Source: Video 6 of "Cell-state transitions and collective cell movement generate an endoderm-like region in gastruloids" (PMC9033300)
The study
The authors grow gastruloids, 3D aggregates of mouse embryonic stem cells, in N2B27 medium with FGF and Activin, give a 24 h pulse of the Wnt agonist Chiron (Chi) from 48 to 72 h after plating, and follow aggregate shape, marker expression and cell movement.

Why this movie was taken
It follows a reporter of the transcription factor Brachyury (T-Bra-GFP) over the day after the pulse, from 72 to 96 h, by epifluorescence. Colour appears to code GFP intensity, from dark blue (low) through green to yellow (high). Two panels side by side, apparently two separate aggregates; the caption does not describe the layout or state the treatment, but the text implies both were Chi-pulsed. Scale bars 100 µm; frame interval not stated and no clock visible in the frames shown. Tilted image borders in the last frame probably come from image registration. The angular bright object at lower right of the right panel is not identified.

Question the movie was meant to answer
How do the level and spatial distribution of the T-Bra signal, and the shape of the aggregate, behave over this period?

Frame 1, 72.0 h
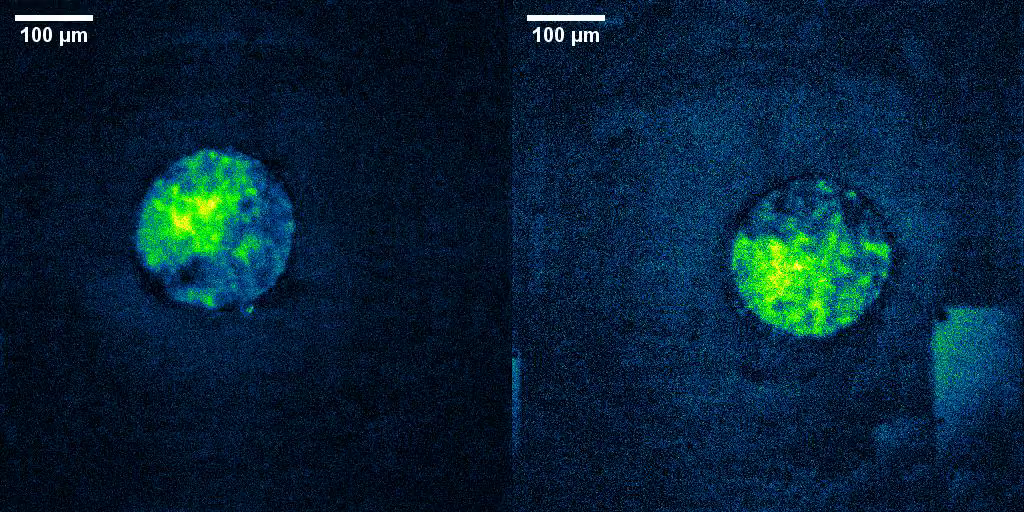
Each gastruloid is a ball of mouse embryonic stem cells leaving pluripotency, without the extraembryonic tissues that help orient the axis in an embryo. FGF and Activin push the cells toward epiblast-like and mesendodermal states, and Chiron inhibits GSK3, which stabilises β-catenin and raises Wnt target transcription. One target is Brachyury, the T-box factor that marks the primitive streak and nascent mesoderm. In other gastruloid work, Brachyury expression becomes confined to one pole, the future posterior, and the aggregate elongates along that axis. The movie tests whether T-Bra-positive cells gather at a pole once the pulse ends, whether their expression holds, and how this relates to shape.

At the end of the pulse, both aggregates are still compact, nearly circular in outline and about 200 µm across, so there is no morphological axis yet. T-Bra is already on in many cells, but unevenly: strong patches sit beside weak ones although all cells were presumably bathed in the same agonist, so the cells probably differ in competence or timing. The signal is also lopsided, most clearly in the second aggregate, where one cap is mostly low. Molecular asymmetry therefore seems to precede shape change, though epifluorescence blends cells through the depth, and GFP persistence can lag behind current transcription.

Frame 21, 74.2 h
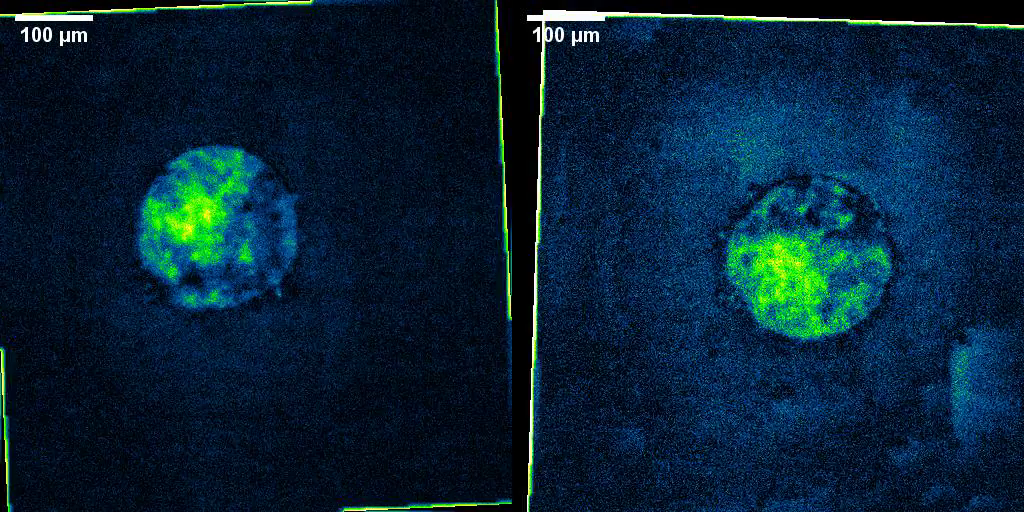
Both aggregates keep the lopsided T-Bra pattern they had at the end of the pulse, and the difference between their two sides becomes somewhat clearer. In each, the strong domain stays on the same side. The first dims only slightly, while in the second the brightest area shrinks by more than a quarter, mostly within the first hour or so. In the second aggregate the domain's edge toward the low cap sharpens, and the flank beside the brightest region becomes patchier. In the first, dark gaps open among the weaker cells opposite the strong domain. Small patches change shape and neighbours while the overall asymmetry persists, so cells are probably shifting locally within a stable pattern.

Sorting of high and low cells, or divergence in their expression as Wnt stimulation is withdrawn, could both sharpen the contrast. If this GFP is long-lived, decay alone would hardly dim the second so quickly, so cells shifting in depth or a small focus or rotation change probably contribute there. Neither outline has elongated, so the T-Bra asymmetry still precedes any shape axis.

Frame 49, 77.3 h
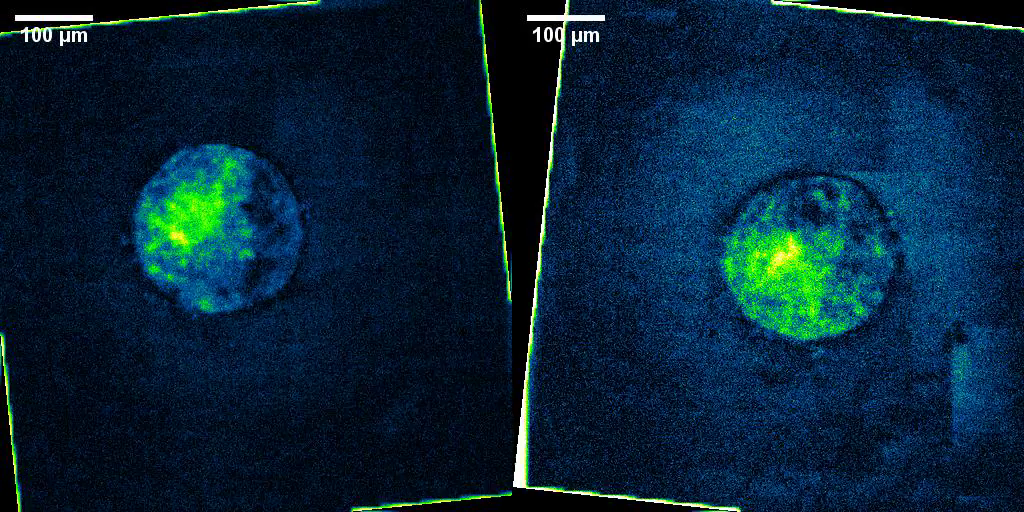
Both gastruloids hold the T-Bra polarity set by the end of the pulse while cells keep rearranging within it. In the first, the strong domain stays on one side as patches near the opposite margin fade or disappear, leaving a broader weak region. In the second, the peak tightens into a focus inside the strong domain. Beside that focus the border with the low cap becomes still sharper around 75 to 76 h, then softens a little by 77.3 h. On the flank, by contrast, it becomes more graded as moderately positive patches appear. High and low cells thus stay separate beside the peak while they intermix along the flank, so any sorting is local and incomplete.

Local cell mixing, uneven reporter loss and cells shifting in depth could all contribute; blended epifluorescence cannot separate them. Sustained strong signal hours after Chiron may reflect endogenous Wnt signalling, or simply persistent GFP.

The outlines become smoother and about 4% wider, but stay round. Cohesive, tissue-like surface tension probably evens out the margin, proliferation probably adds the width, and polarised T-Bra still comes without elongation.

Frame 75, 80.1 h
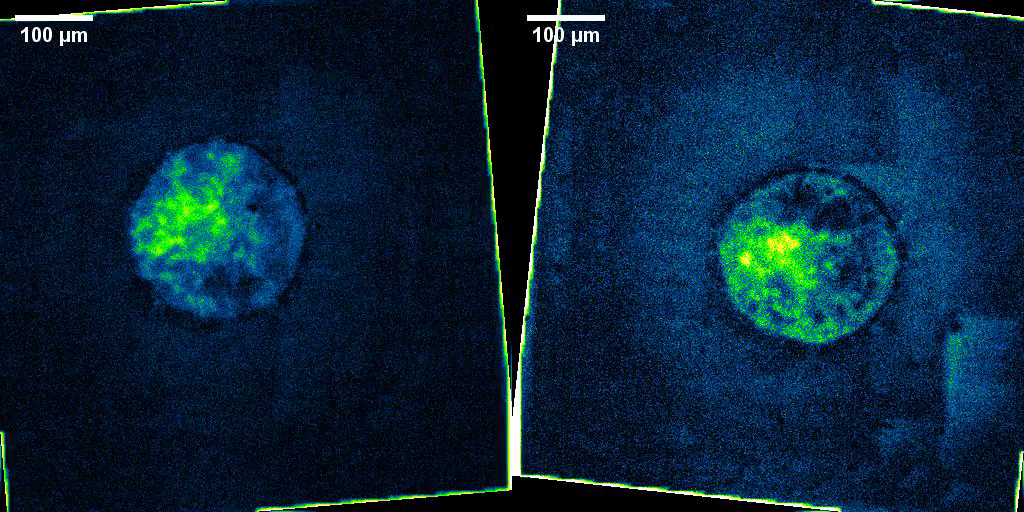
The two gastruloids keep T-Bra on the same side, but the domain behaves differently in each. In the second, the flank that had gained moderate signal loses it again. A strand of stronger cells reaches into it from about 77.7 h, is clearest around 78 to 79 h, and by about 80 h has thinned to fragments along the border of the low cap. Dark gaps with a weak rim are left behind it, while the strong half stays bright and gains a second focus near its margin. The flank of the domain therefore fluctuates around a stable polarity.

In the first, the brightest focus fades and the strong domain breaks into patches, while dark gaps on the weak side partly fill with low signal. Dispersal of high cells, falling expression after Chiron or a shift in depth could explain this.

Both aggregates are 3 to 4% wider, probably from proliferation. The first has a slightly bumpier margin, but neither has elongated.

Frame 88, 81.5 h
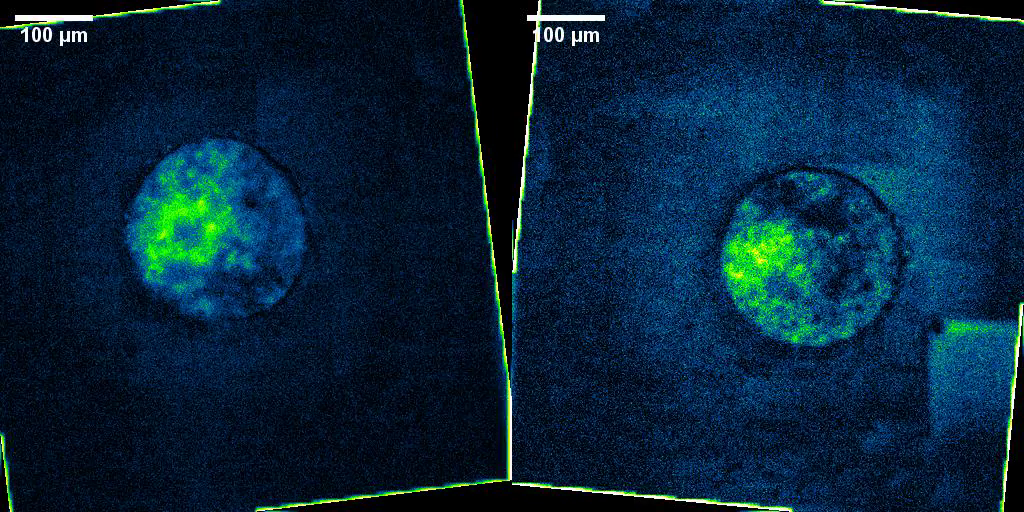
T-Bra-positive cells now occupy a more compact domain in the second gastruloid. Between about 80.3 and 80.8 h a short strand of stronger cells still borders the low cap, but it fades by 81.5 h. The two bright foci give way to a broader, slightly dimmer peak nearer the margin, while the rest of the strong half weakens. Inward-lying cells moving toward that pole, or losing reporter there, would both fit. A slight roll of the aggregate could also shift the peak outward.

In the first gastruloid, the patches I described as breaking up at 80.1 h reconnect. From about 80.8 h strong cells form a ring around a weak centre that becomes clearer by 81.5 h. The centre could be a group of T-Bra-low cells, a small cavity or dying cells; T-Bra alone cannot tell.

Both gastruloids stay round, so this internal reorganisation, with polarity kept, still produces no elongation.

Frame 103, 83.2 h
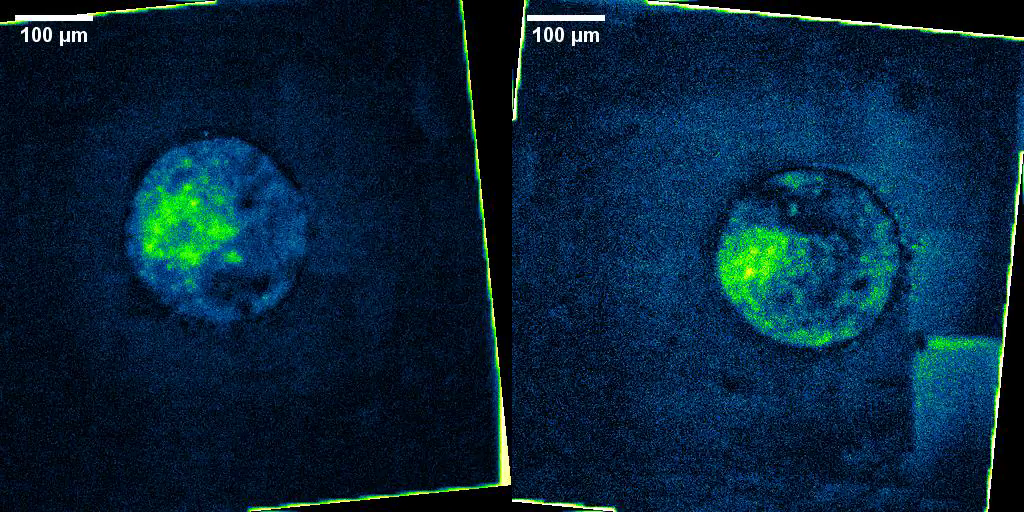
T-Bra-high cells now form a more compact domain in both gastruloids, on the same side as before. In the first, the ring stays distinct until about 82.6 h; its weak centre then narrows and is a small, faint remnant by 83.2 h. Strong patches also recede from one flank, leaving a broader, more even low region. A lasting cavity at that centre, which I considered at 81.5 h, is therefore less likely; neighbouring cells are probably moving in or over it.

In the second gastruloid, the interior beside the pole keeps weakening while the peak stays at the margin. From about 82.3 h, moderately positive cells also form a patchy rim reaching around toward the far side. Polarisation is thus not simply the loss of T-Bra everywhere but one pole. Outward cell movement or faster reporter loss inside could give this pattern, as could a change in focal depth.

The strong pole of the second may bulge by a few micrometres, but neither gastruloid has clearly elongated.

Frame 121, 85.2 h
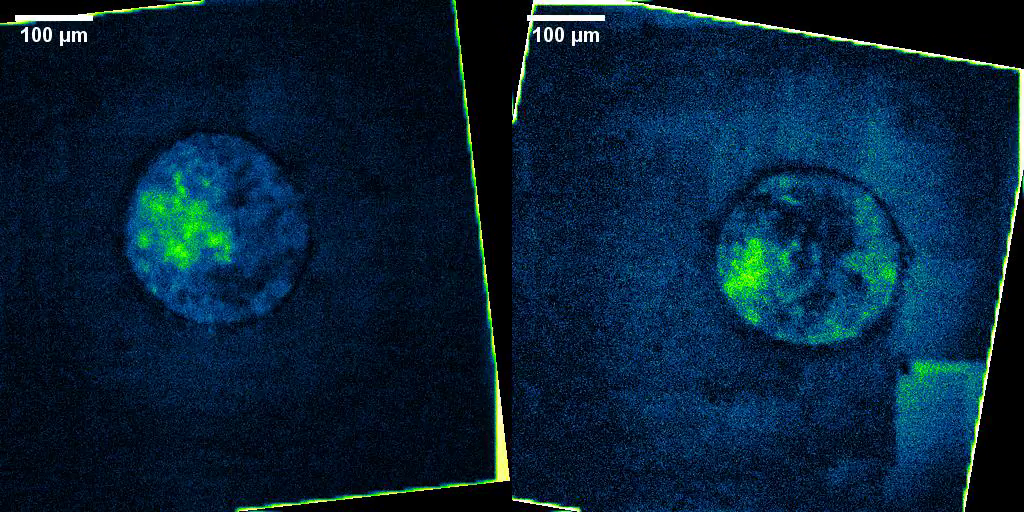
The second gastruloid gains a weaker T-Bra patch opposite its pole while the pole itself recedes. Its strong domain shrinks and dims but stays at the same margin, and the moderately positive rim on the far side thickens into a distinct patch by about 84.2 h and then extends inward. The low region between them widens. Expression may be falling in the core as cells at the far rim gather or raise T-Bra. The image alignment turns this panel further, mainly around 84.5 h, so the aggregate probably rotated, and a roll could also have brought other T-Bra-positive cells into view.

In the first gastruloid, T-Bra stays one-sided, but the strong domain contracts and becomes more ragged, leaving weak cells along its edge. The last trace of its weak centre disappears by about 84 h. The opposite flank dims, so its dark gaps stand out less because the cells around them lose signal. Reporter decline after Chiron and local mixing both fit.

Neither gastruloid has clearly elongated. The second is only about 3% longer along its T-Bra axis than across, too little to separate from error in tracing the outline.

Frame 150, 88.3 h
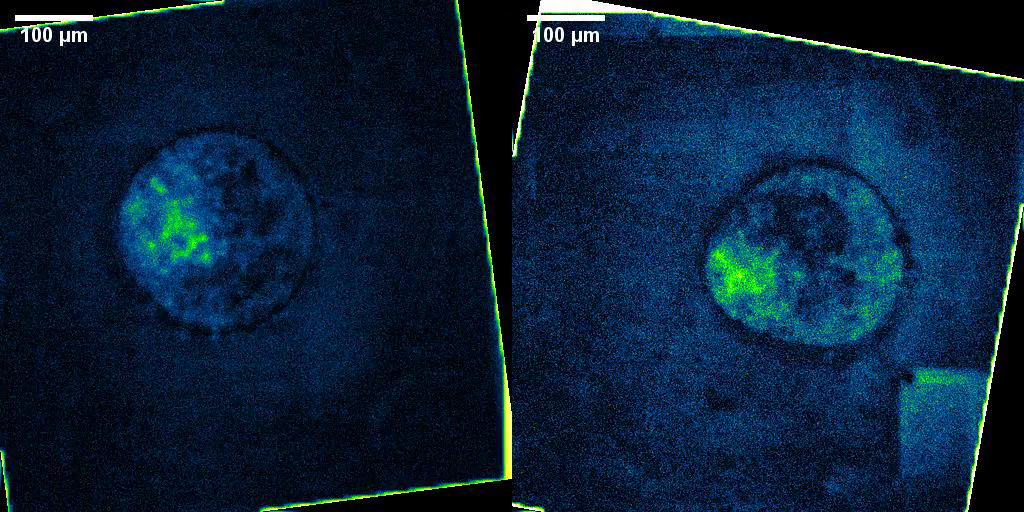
The second gastruloid is beginning to change shape at its T-Bra pole. From about 87.2 h the strong domain sits in a slightly tapered end, with a straighter flank beside it, and by 88.3 h the aggregate is about 8% longer along the T-Bra axis than across it. The pole had first brightened briefly, around 86.2 h, with little change in the area of its strong domain, and it remains by far the strongest region. The far-side patch flattens into a weak crescent along the rim, while scattered low areas merge into one larger low region. Cells of like state probably cohere, and directed rearrangement at the pole could push it outward, though a roll could also expose an existing bulge.

The first gastruloid keeps its T-Bra polarity but stays round. Its strong domain dims and fragments to about half its area at 85.2 h, and the opposite flank fades to a low level, consistent with falling expression, mixing or bleaching. Sharing polarity thus does not mean sharing timing of shape change.

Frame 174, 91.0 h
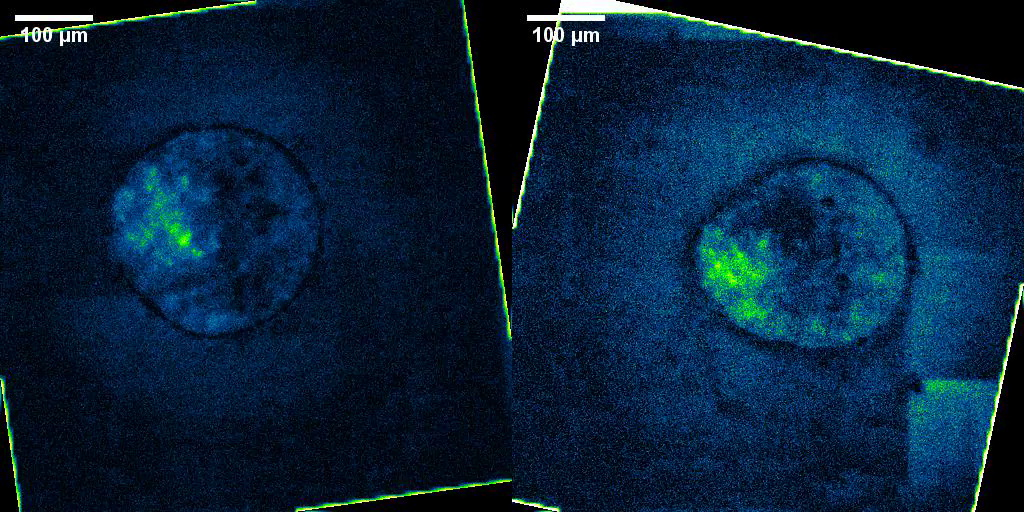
T-Bra-high cells in the second gastruloid stay in the tapered end while the far side loses signal, so polarity and shape become better aligned. The weak far crescent breaks into small patches by about 90.5 to 91.0 h, and the strong domain spreads along one margin of the tapered end. The aggregate lengthens along the T-Bra axis by perhaps 5%, with little change across it. The taper has now lasted almost four hours, so a brief roll is a less likely explanation than at 88.3 h. Cells probably rearrange toward the pole, with growth adding volume, while reporter declines elsewhere.

The first gastruloid may be starting the same change later. From about 90.1 h its T-Bra side protrudes slightly, and by 91.0 h a shallow shoulder sets it off from the adjacent flank. The strong domain keeps thinning and dimming, so if this bulge is real, it forms without a rise in T-Bra signal. Its overall width grows about 5% in both directions, so this is not yet elongation.

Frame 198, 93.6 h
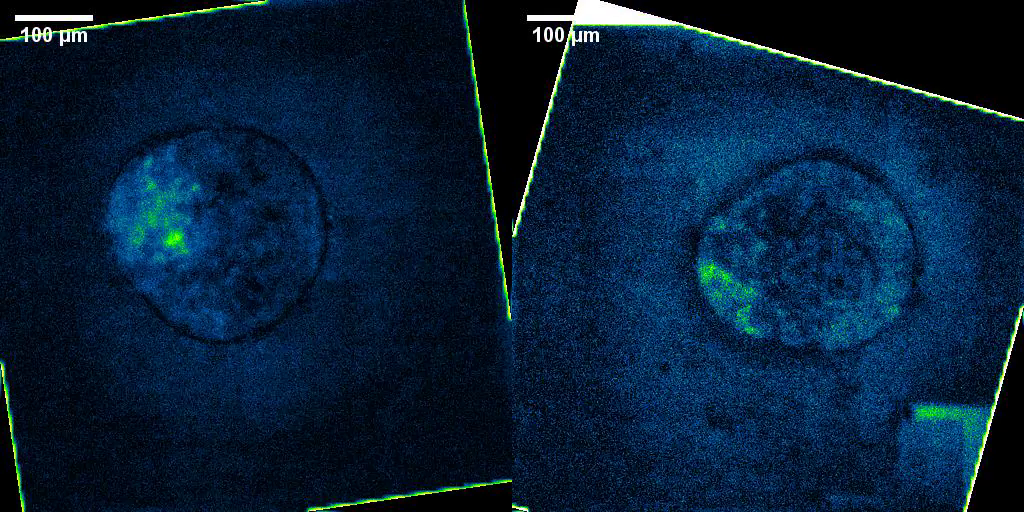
Polarity and shape now coincide in both gastruloids, while T-Bra falls in the second. Its strong domain shrinks steadily, losing about two thirds of its area, and by 93.6 h is a thin band along the margin of the tapered end. The cells just inside are now weak, and the signal at the far rim holds until about 91.9 h, then fades to a diffuse, low level. Loss of expression as cells leave a primitive-streak-like state would fit, as would bleaching or inward-lying cells moving out of focus. The taper persists, and the aggregate keeps lengthening slowly: about 5% along the T-Bra axis against 2 to 3% across. Elongation thus continues as the reporter declines.

In the first gastruloid, the bulge suspected at 91.0 h persists and becomes clearer, with a straighter flank beneath it. The aggregate widens slightly more along the T-Bra axis than across it. Moderately positive cells fill the bulge, while the brightest focus lies further inward. The whole T-Bra domain, rather than just its brightest cells, probably takes part in the outgrowth.

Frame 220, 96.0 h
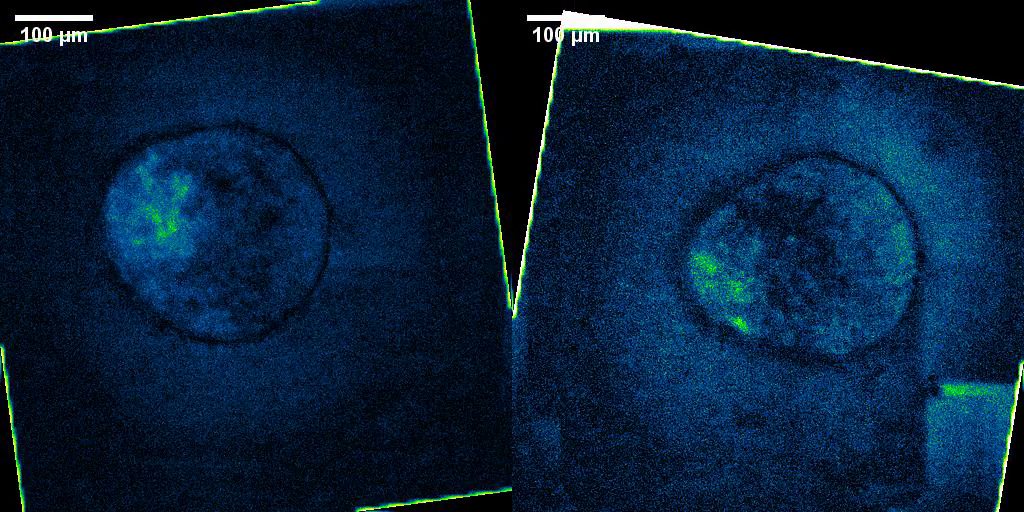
Both gastruloids end the day with T-Bra still concentrated at the end that protrudes. In the second, the thin band stops shrinking, and by about 95.5 h weaker cells fill in behind it, so it ends as a patch along the tapered margin. Restriction and dimming of T-Bra thus level off here, although weak, shifting signal also remains along the far rim, so restriction to one pole is incomplete. Its taper becomes clearer, but length and width each grow by only 2 to 5%, suggesting growth as well as reshaping.

In the first, the bright inner focus breaks up after 94.0 h into a more even network with a fairly distinct edge against the low region. The bulge persists, making the outline slightly egg-shaped.

Since 72 h, each has grown from a ball just over 200 µm across to about 285 by 265 µm in the first and 292 by 250 µm in the second, slightly more than twofold in volume if depth kept pace, probably through proliferation. T-Bra asymmetry preceded shape asymmetry by about 15 h or more. That order fits polarised cells driving local outgrowth, but does not prove that Brachyury causes it.

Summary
Two gastruloids turn uneven T-Bra expression into a small, localised outgrowth. Chiron activates Wnt targets, including Brachyury, presumably in all cells. At 72 h, however, both round aggregates, just over 200 µm across, already carry T-Bra mostly on one side. Until about 86 h patches merge, split and fade, yet the strong side stays the same. By 83.2 h T-Bra-high cells form a more compact domain in both; the second also gains a weaker far rim. The second tapers visibly at its T-Bra pole from about 87.2 h, and the first bulges there from about 90.1 h. By 96 h they measure about 285 by 265 µm and 292 by 250 µm, slightly more than twice the starting volume if depth kept pace, with a smaller, dimmer T-Bra domain at the protruding end. Proliferation probably supplies the added volume. Local rearrangement, adhesion differences and falling expression could together produce the restriction and bulging, but the movie does not separate them.

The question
The movie answers partly. T-Bra signal falls overall, with fluctuations: slowly at first, then faster from about 80 h in the second and 84 h in the first. It narrows from about half or more of each aggregate at 72.0 h to one pole (83.2, 91.0 and 96.0 h). In the study's plate movie, the signal of many pulsed aggregates likewise peaks near 80 h and has fallen by about 88 h, while unpulsed ones stay dark. Shape stays near-circular through 83.2 h. The T-Bra pole then protrudes, visible in the second at 91.0 h and in both by 96.0 h. Elongation is modest: the second ends 15 to 20% longer than wide, the first about 7%. Restriction is incomplete in the second, where a weak far rim remains. Distribution and shape are therefore fairly clear. Level is less so, because bleaching, GFP lifetime, depth and growth all affect brightness. The movie cannot distinguish cell sorting from local loss of expression, and it shows only two aggregates.

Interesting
1. The side with most T-Bra at 72 h later protrudes in both, so the axis may be set during or before the pulse. In other gastruloids T is already asymmetric by 48 h, before Chiron [PMC11607688], and Chiron adds a global, transient response that relaxes back to the original position [PMC5702072]. Confidence is moderate: there are two examples. The alignment corrects only about 10 to 15° of turning in the image plane, but rolling out of that plane would be missed. Photoconverting one side at 72 h and scoring where it ends up in many aggregates would test this.

2. The T-Bra domain shrinks in absolute area while the aggregate grows, so dilution by expanding negative cells cannot alone explain it. Summed signal falls too, so sharing GFP among daughter cells is probably not enough either. Bulging also proceeds as signal falls, perhaps because cells are leaving a streak-like state. I am fairly sure of the shrinkage, less of the cause. Light-sheet lineage tracing, bleaching controls and staining for Brachyury protein, mesoderm and endoderm markers would help.

3. The second gastruloid's far rim gains T-Bra from about 82.3 h and fluctuates to the end. It could be a competing pole, or cells rolled into view. Confidence is low. Three-dimensional imaging with a Wnt reporter, and Wnt secretion inhibition after 72 h, would distinguish these.

